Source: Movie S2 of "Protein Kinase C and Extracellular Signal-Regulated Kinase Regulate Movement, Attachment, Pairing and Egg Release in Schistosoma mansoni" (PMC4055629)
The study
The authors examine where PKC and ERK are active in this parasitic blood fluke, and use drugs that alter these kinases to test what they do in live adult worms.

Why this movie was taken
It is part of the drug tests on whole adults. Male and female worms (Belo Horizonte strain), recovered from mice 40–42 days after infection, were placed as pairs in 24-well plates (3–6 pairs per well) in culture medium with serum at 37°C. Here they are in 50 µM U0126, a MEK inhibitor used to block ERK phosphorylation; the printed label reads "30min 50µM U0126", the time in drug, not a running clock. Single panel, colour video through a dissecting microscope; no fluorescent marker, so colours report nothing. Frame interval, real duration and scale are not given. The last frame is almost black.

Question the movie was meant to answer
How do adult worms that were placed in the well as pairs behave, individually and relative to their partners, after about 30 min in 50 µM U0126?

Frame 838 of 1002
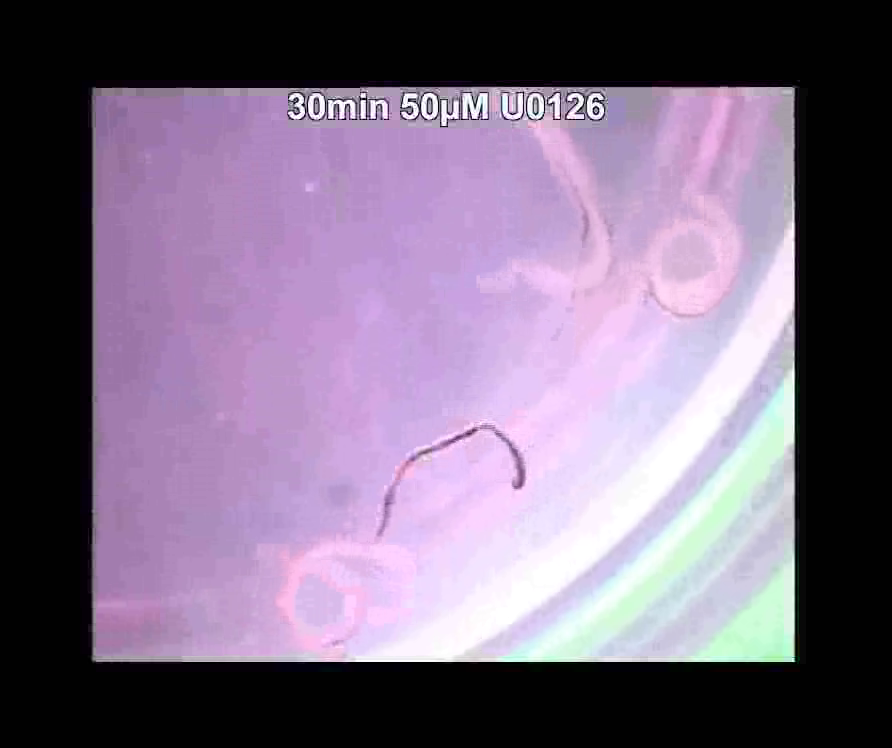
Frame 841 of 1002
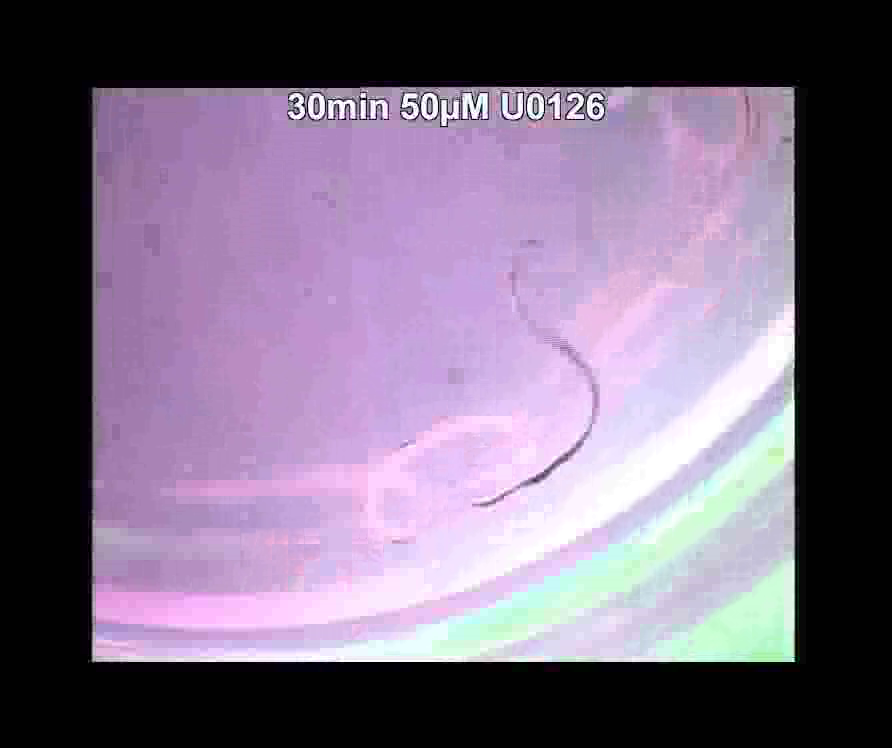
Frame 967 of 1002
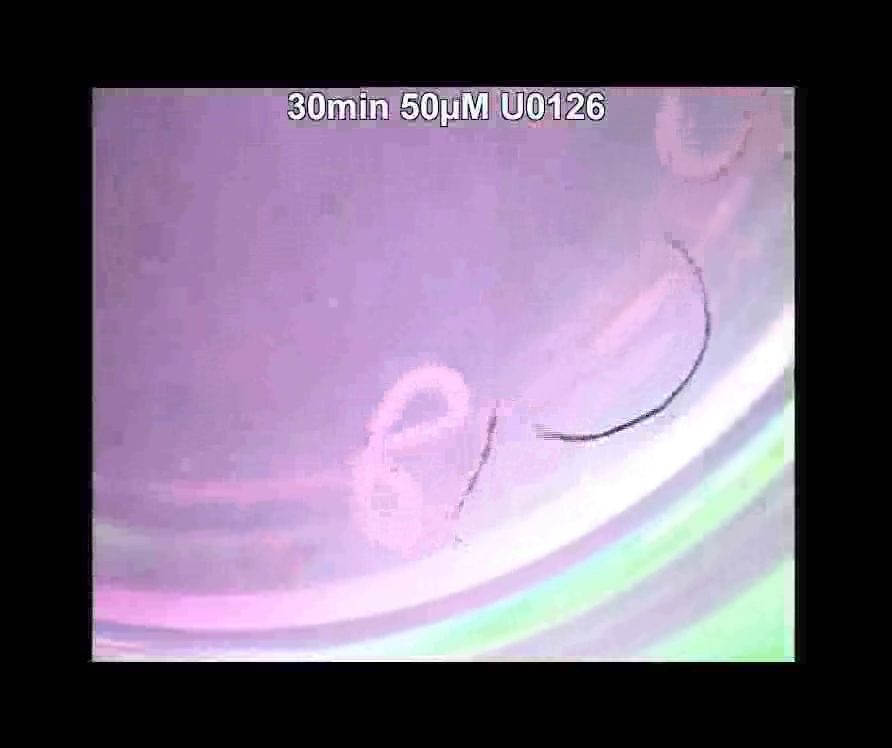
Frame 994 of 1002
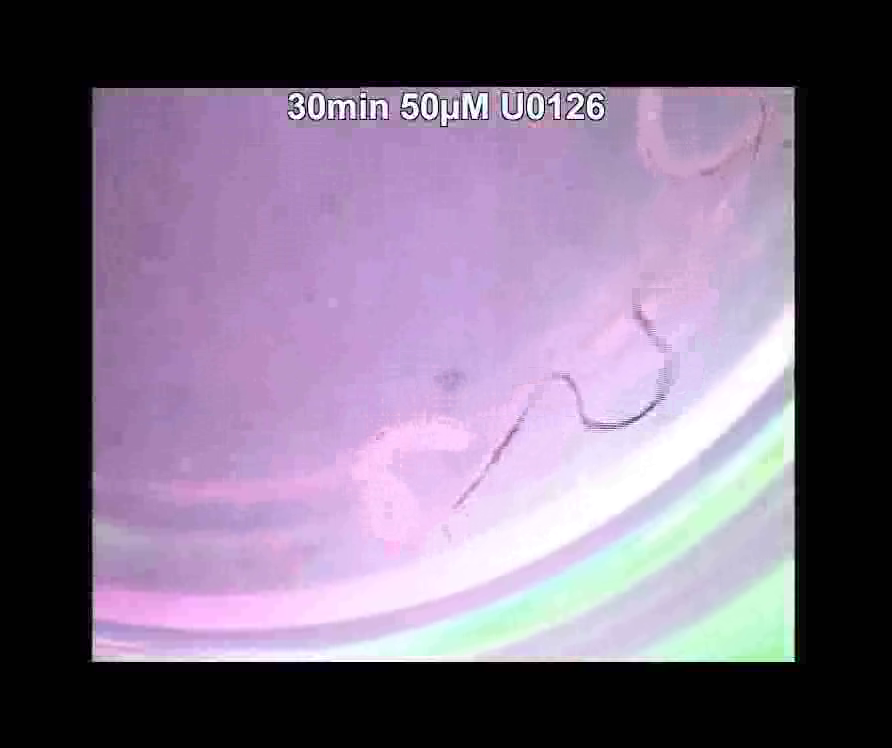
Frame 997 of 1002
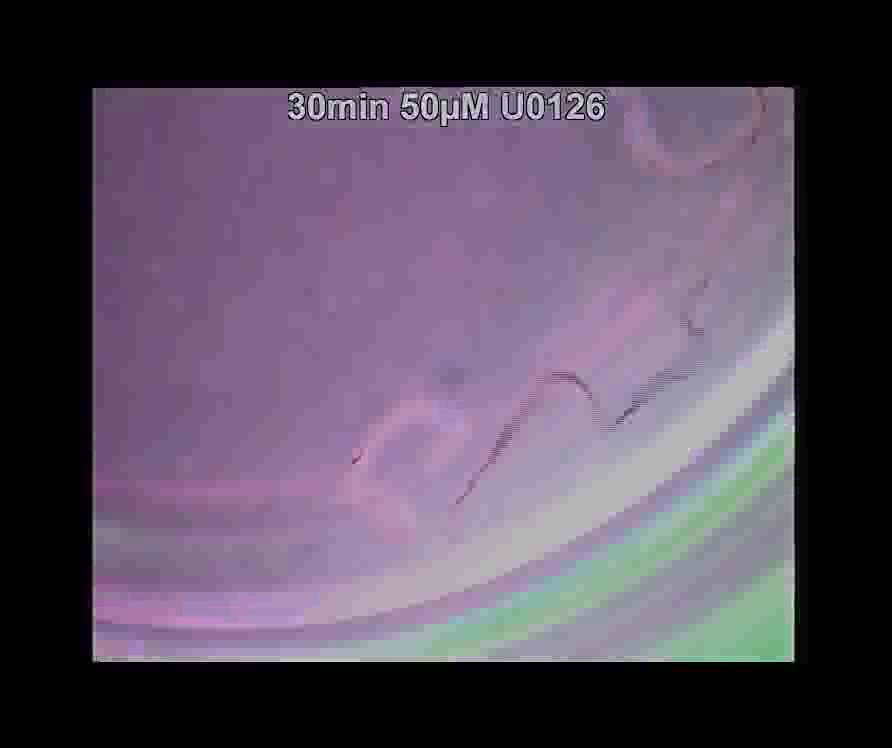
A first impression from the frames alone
Tail stays in one spot like a pivot although a gap separates it from the male. From 841 to 997 the female's front sweeps from an S to a long arc along the wall and back. Her dark tail end stays within a small patch beside the male's lower body, even in frames (967, 971, 994) where a gap is visible. In 967, 971 and 994 a short, faint segment lies just beyond the dark tip, bent away from the line of the body. A freely bending worm would be expected to shift at both ends, so the tail may still be held. Possible holds are a pale, gut-free tail tip gripped by the male, a mucus or tegument strand, or adhesion to the dish. This would make the pair tethered, not separated, and it qualifies the notes' reading of the gap as loss of contact. The fixed position is seen; the tether is inference.

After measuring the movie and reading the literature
Female worm's tail is last beside male
In one blood-fluke pair coming apart in drug, the female's tail stays at the male's edge while her front sweeps about; near the end a hooked tail tip shows outside him, which looks like loss of contact, but the film cannot rule out that she is still loosely held.

Schistosome females live in a groove of the male's body. The first reader saw that, late in a film of worms in 50 µM U0126, one female's tail stays in one spot while her front swings, even across a gap, and suggested a tether.

What speaks against my reading comes first. An automatic test for tail release did not discriminate: darkness beyond the male's border was high in 17 of 17 frames after 953 but also in 24 of 55 before, and a control box was dark too. A similar gap at about 793-805 closes again by 813. Tracing failed, so tips are hand-read, unblinded, and come from one pair. No test of a grip could be run.

The asymmetry is real but milder than a pivot. In one uncut stretch the tail's rms spread is 24 px (29 readings) against 76 px for the far end (20), with a tail range of 50 x 82 px.

The late gap has a plain reading. The visible tail ends within 5 px of the male's outline in 19 of 20 samples from 843 to 953, and 10-31 px outside in 8 of 8 from 957. Between 951 and 957 a hooked stretch turned away from the male comes into view. The 'faint segment' is best read as the end of that hook, the break in it being a thin stretch that fades over a bright, compressed background. No strand is visible, but a pale one could be missed.

Earlier, the tail shifts across the dish with the male (y correlation 0.94, x only 0.35, 11 frames) and lies against his projecting end. That argues against adhesion to the dish, not for any particular hold. Ends of the free female in Movie S3 also dwell, and the S2 tail stays the quieter end after 953 (15 vs 35 px), so stillness alone proves nothing.

None of four other movies clearly repeats it. The source paper reports separation, 96% within 1 h, and posterior-tip speed, but in what I read not the order of exit. A related paper describes a female protruding considerably while still paired, so partial exit is known; only the tail-last detail in one pair is added.

My commitment: tail-last uncoupling with loss of contact near frame 955, about 50%; no hold at all, 25%; a hold lasting through the gap, 22%; adhesion to the dish, 3%. Grip, cause and drug role are untested.

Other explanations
1. No hold: the female explores with her front while a quiet tail lies beside or under the male (about 25%). For: ends of the free S3 female also dwell, 4.5 px rms over 32 frames (n=5) and 18.5 px over 48 frames (n=6), at another panel scale; the S2 tail stays quieter than the head even with its tip outside the male. Against: the tail stays with a moving male for hundreds of frames.
2. Hold persisting through the gap, by pale tail tip, mucus or tegument strand (about 22%). For: tail stays 10-31 px from the male, and the gap of about 793-805 closes again, as a hold would allow; simple re-contact would too. Against: the tip hooks away from the male, and averaged images show no strand, though a thin pale one is below resolution.
3. Tail stuck to dish or wall (about 3%). Against: 162 x 237 px relocation in 5-690, and tip shift from (446,545) to (485,528) in 953-971.
4. The segment beyond the tip as a pure codec relic: less likely, since the tail is continuous in 957-961; but compression plausibly makes the break within it.

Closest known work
Nearest opened: PMC3542114 (passages), natural uncoupling of S. mansoni, including a female still in copula at 30 min that had protruded considerably from the male's canal. Same: partial exit as an intermediate. Differs: no U0126, no tracking, and the passages read do not say which part leaves last. Left as new: only that in this one U0126 pair the tail is the last part seen beside the male.
PMC4055629 (source; passages opened): same movie; reports separation, not the order of exit.
PMC6743411 (passages opened): review; female lodged in the male's canal; background only.
PMC10522684 (not opened; start of abstract): secreted products activate ERK in the opposite sex; no bearing on tail position.
Five searches showed no title or abstract on tail-last release.

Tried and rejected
Automatic tracing ran into the male and other worms; replaced by hand-read tips. The fixed-box darkness test for release was not specific and is reported as failed. Speed in mm/s was dropped: 105 px/mm assumes the fitted rim is 15.6 mm across, and the frame rate is unknown. Low tail spread as proof of a tether was rejected because free ends in S3 also dwell. Other pairs in S2 were not tracked.

